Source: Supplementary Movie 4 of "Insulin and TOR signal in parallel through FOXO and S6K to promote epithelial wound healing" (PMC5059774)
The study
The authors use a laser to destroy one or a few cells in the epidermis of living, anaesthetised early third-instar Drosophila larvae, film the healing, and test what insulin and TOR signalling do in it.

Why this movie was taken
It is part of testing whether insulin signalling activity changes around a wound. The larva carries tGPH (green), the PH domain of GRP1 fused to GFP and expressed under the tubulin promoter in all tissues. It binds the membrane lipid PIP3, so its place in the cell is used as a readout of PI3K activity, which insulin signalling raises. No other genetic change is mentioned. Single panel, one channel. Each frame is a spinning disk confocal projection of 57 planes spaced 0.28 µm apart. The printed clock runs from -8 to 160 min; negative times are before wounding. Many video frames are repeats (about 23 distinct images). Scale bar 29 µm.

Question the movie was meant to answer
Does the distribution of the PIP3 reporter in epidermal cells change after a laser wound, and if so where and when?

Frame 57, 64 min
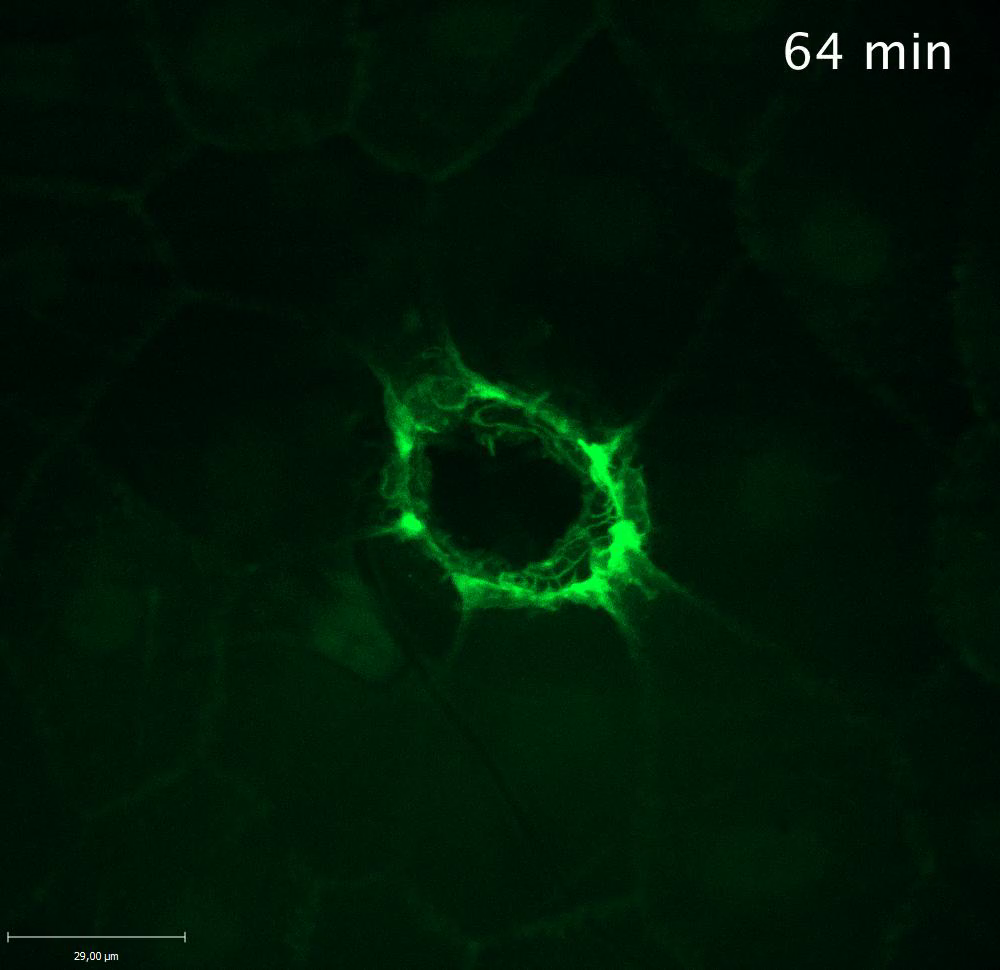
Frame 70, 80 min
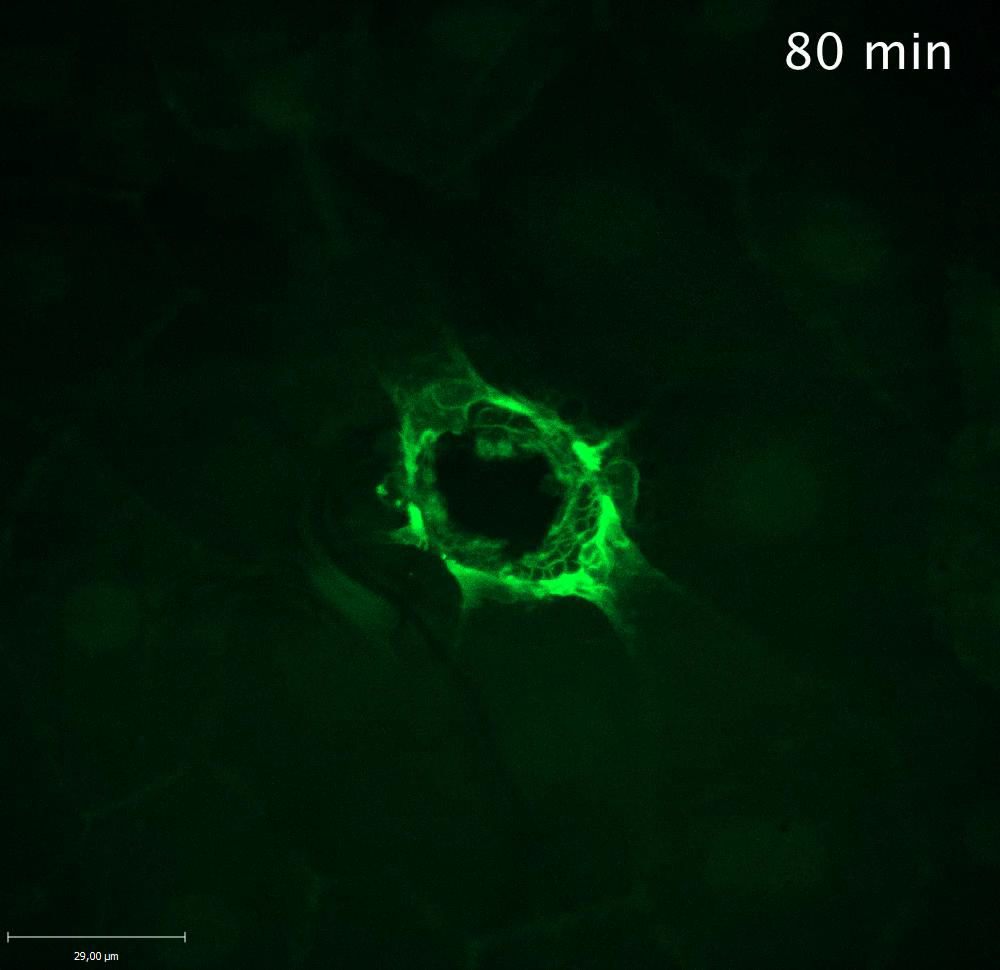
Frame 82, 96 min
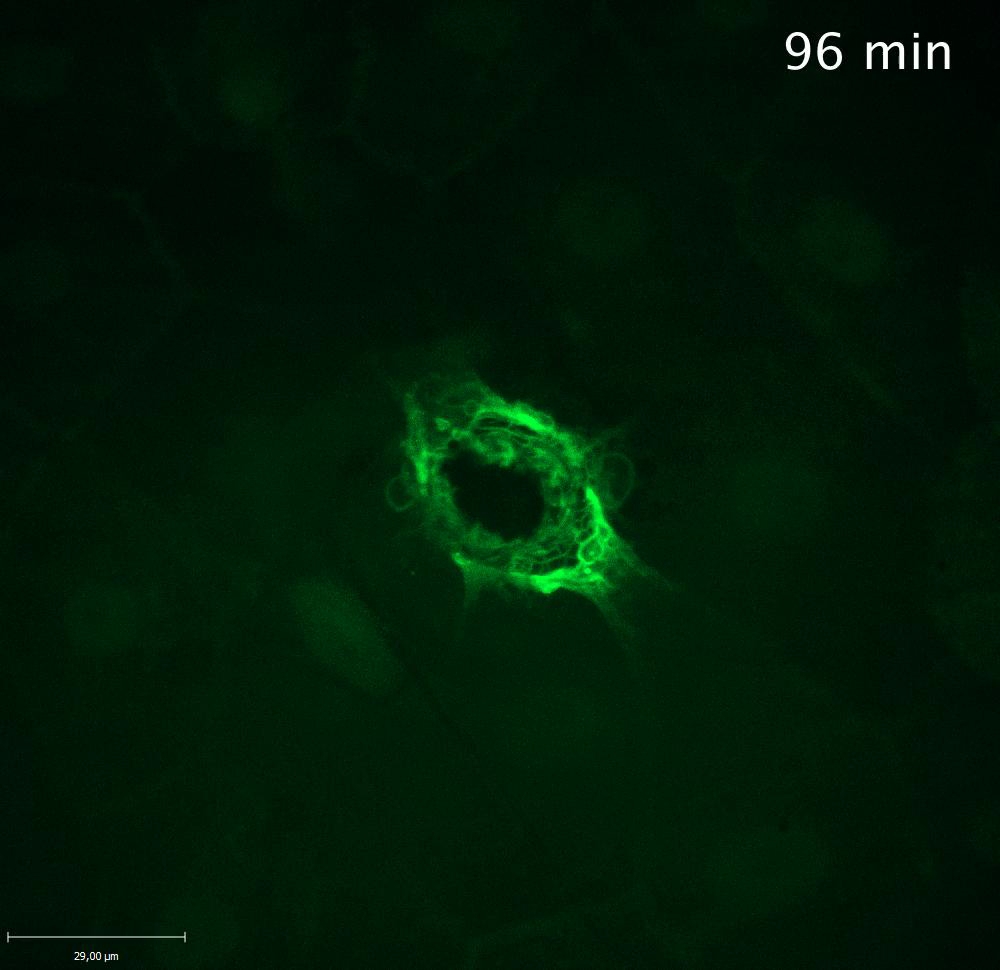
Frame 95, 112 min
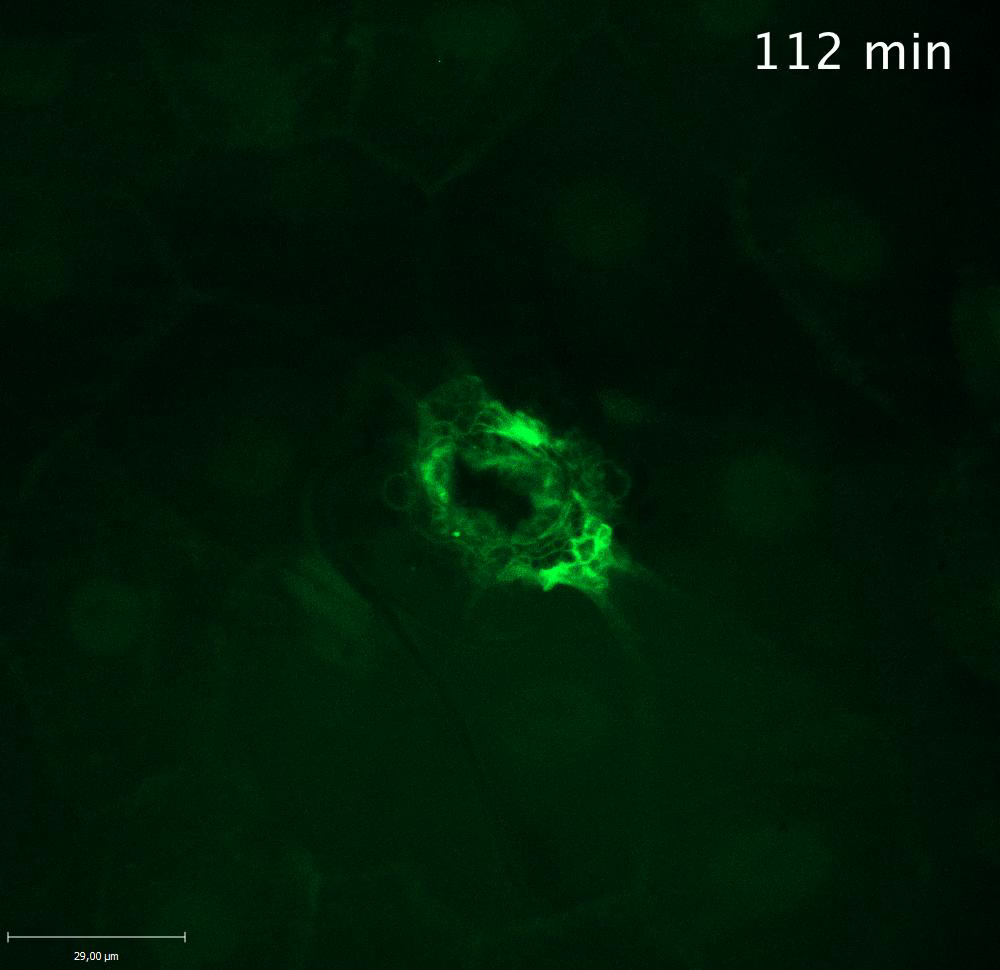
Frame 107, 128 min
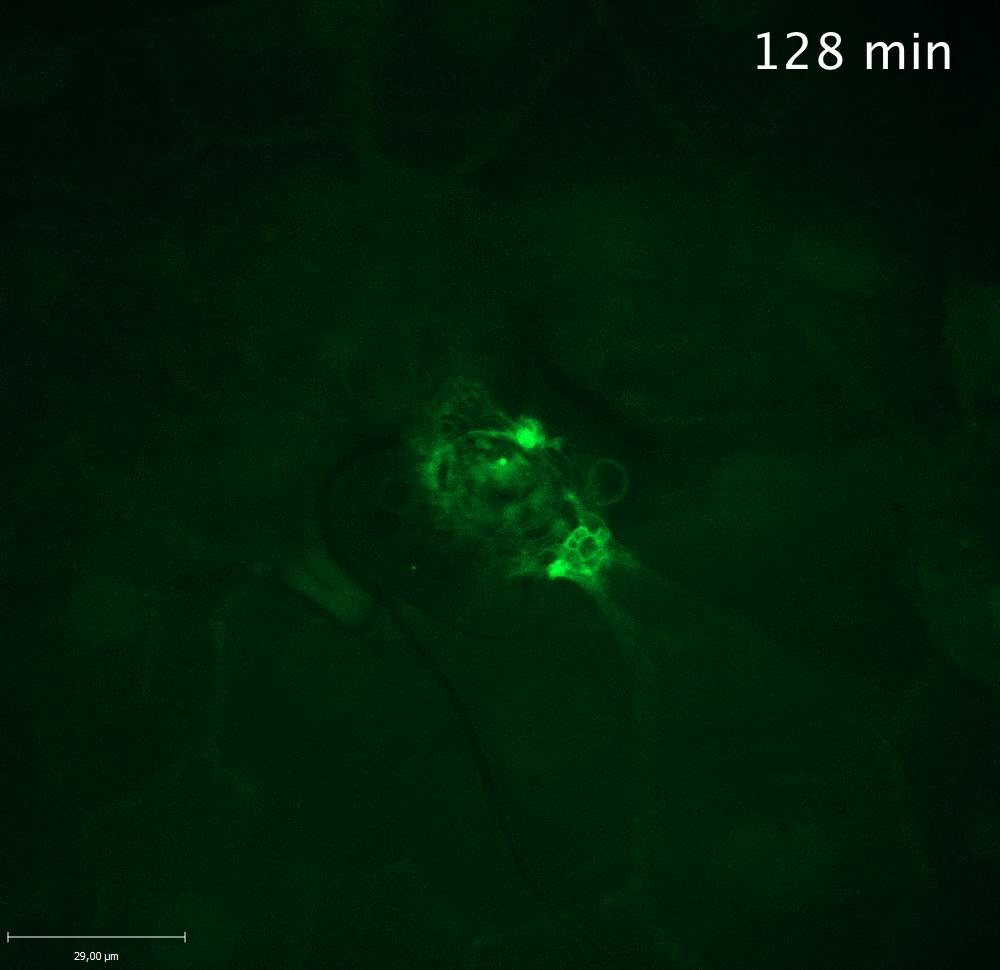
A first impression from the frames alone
Large tGPH-outlined rings stay in place while the wound margin moves away from them. Seen: a loop several micrometres wide lies against the right rim at 72 min. It becomes a round ring and is still visible at 136 min at nearly the same place, while the rim beside it moves inward by several micrometres. On the left, puncta at 80-88 min give way to a similar ring at 96-112 min, also nearly stationary. Inference: these structures are left at the former margin rather than carried with the edge, so they may be attached to cuticle or basal lamina, or sit in cytoplasm that does not flow with the front. Candidates are macropinosome-like vacuoles that keep PIP3 unusually long, membrane domes or blebs, or retraction remnants. Macropinosomes in other cells usually lose PIP3 within minutes, so a lifetime of about an hour would be unusual. The fixed position is a new point, since earlier notes stressed only persistence.

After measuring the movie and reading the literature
Two membrane rings lag behind a closing wound
In one fly larva, two membrane loops marked by a PIP3 reporter rounded into rings 5 to 7 micrometres wide just behind a closing wound edge and moved inward less than the edge did before fading after about 40 to 60 minutes.

First, what could not be tested: whether the rings are closed, at what depth they lie, and whether they take up fluid. The movie is a projection at 8-min intervals. The one available test of a hollow vacuole, a dark interior, came out against it. The finding rests on two rings in one larva and appears in 0 of 5 other movies, including the only other tGPH wound.

What is seen is real. When one epidermal cell is killed, its neighbours load the wound-facing membrane with PIP3 and close the gap. On the right, a PIP3-positive band lies behind the rim at 40-64 min, shortens and rounds at 72-88 min, is a ring about 7 um wide at 104-128 min, and breaks into arcs by 144 min. On the left, a loop on the rim at 64-72 min carries two puncta at 80-88 min and is a 5-um ring at 96-112 min. I read puncta and ring as one structure.

'Stay in place' is nearly right. The left ring shifts 0.4 um at 72-112 min while the hole edge beside it moves 3.4 um. The right ring's outer edge moves 2.3 um in 64 min, against 6.3 um for the hole edge by 112 min. Against the bright rim the right-hand difference is only two-fold, and some of the ring's movement is tissue shift. The neighbour's nucleus moves 5.2 um, more than the ring.

My preferred account, about even odds, is PIP3-rich membrane folded behind the contracting rim that rounds into a pocket or vacuole. Its origin from the rim favours this over a haemocyte. In another larva Src-GFP shows loops behind the rim, and Fig. 3a shows round cytosol-free vacuoles beside a wound; linking them is inference. The main rival is a fold still open to the rim. It needs no unusual PIP3 lifetime, and the interiors, no darker than their surroundings, fit it well. The left site looks dark at 120 min, but the measurement barely supports that. Attachment to cuticle or basal lamina is a guess.

The paper prints this movie in Fig. 2a and discusses only edge PIP3 and its decline; its tGPH plot ends at 50 min. The nearest paper I opened besides the source puts Sktl and integrin at the rear of wound-edge cells, without rings in the passages read. Abstracts report PIP3 macropinocytic cups in other cells. The most likely reading is a wound-edge version of known membrane folding or macropinocytosis: modest interest, pending single planes and a fluid tracer.

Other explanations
1. Open fold, bleb or lamella edge still continuous with the rim (about 35%). For: early forms are continuous, the inner side touches the rim, interiors are not dark; it explains an hour of PIP3 with no unusual vacuole. Against: near-complete circular outlines at 128 min (right) and 104 min (left). Not excluded.
2. Haemocyte on the wound; tGPH is in all tissues (about 7%). For: size, roundness, slow movement. Against: both rings arise from the rim over several images; no arriving cell, nucleus or filled cytosol seen.
3. Retraction remnant stuck to cuticle or basal lamina (about 5%). For: lags rim and nucleus. Against: it rounds and shifts with the tissue; depth unknown.
4. Artefact or serial replacement by different structures at one site (about 3%). Frame repeats affect only copies within each 8-min image; field shift is inward on the right and small on the left, and does not give ring-versus-rim differences at the same height. Replacement between images cannot be ruled out.

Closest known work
Nearest paper opened: PMC5059774 (source). Same wounds and reporter; edge PIP3 and debris uptake reported. Left as new: two tGPH-outlined rings behind the rim in one wound.
PMC6842001 (opened by keyword): larval wounds, Sktl (the PI(4,5)P2 kinase) and integrin at the rear of wound-edge cells; passages returned describe neither PIP3 nor rings.
Not opened, abstract or opening only: PMC5813501, PIP3 patches organise macropinocytic cups, not wounds; PMC9203271, macrophage macropinosomes shrink, whereas the right ring keeps its size at 104-128 min; PMC5962816, dextran macropinosomes in Drosophila embryos, no wound in the abstract; PMC8728012, haemocytes captured at larval wounds, relevant to rival 2.
Seven searches gave no PIP3 rings left behind an epithelial wound edge; they reach open titles and abstracts only.

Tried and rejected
Carriage with the neighbour's cell body: the nucleus moves 5.2 um, the ring edge 2.3 um. Repeated frames: 22 images differ. Whole-field ring detection: uninformative beside the rim. Random-position control: no output, so no false-positive rate is given. Early right circle fits (72-96 min): discarded, inner half hidden by rim. Left fit at 120 min (centre 404.5): likely pulled by rim, not used for position. Small spots in Movie 5: inside the wound bed and becoming filled bright dots, probably debris. Movie 9 (mCD8, InR-DN): nothing comparable at the size shown; different genotype.

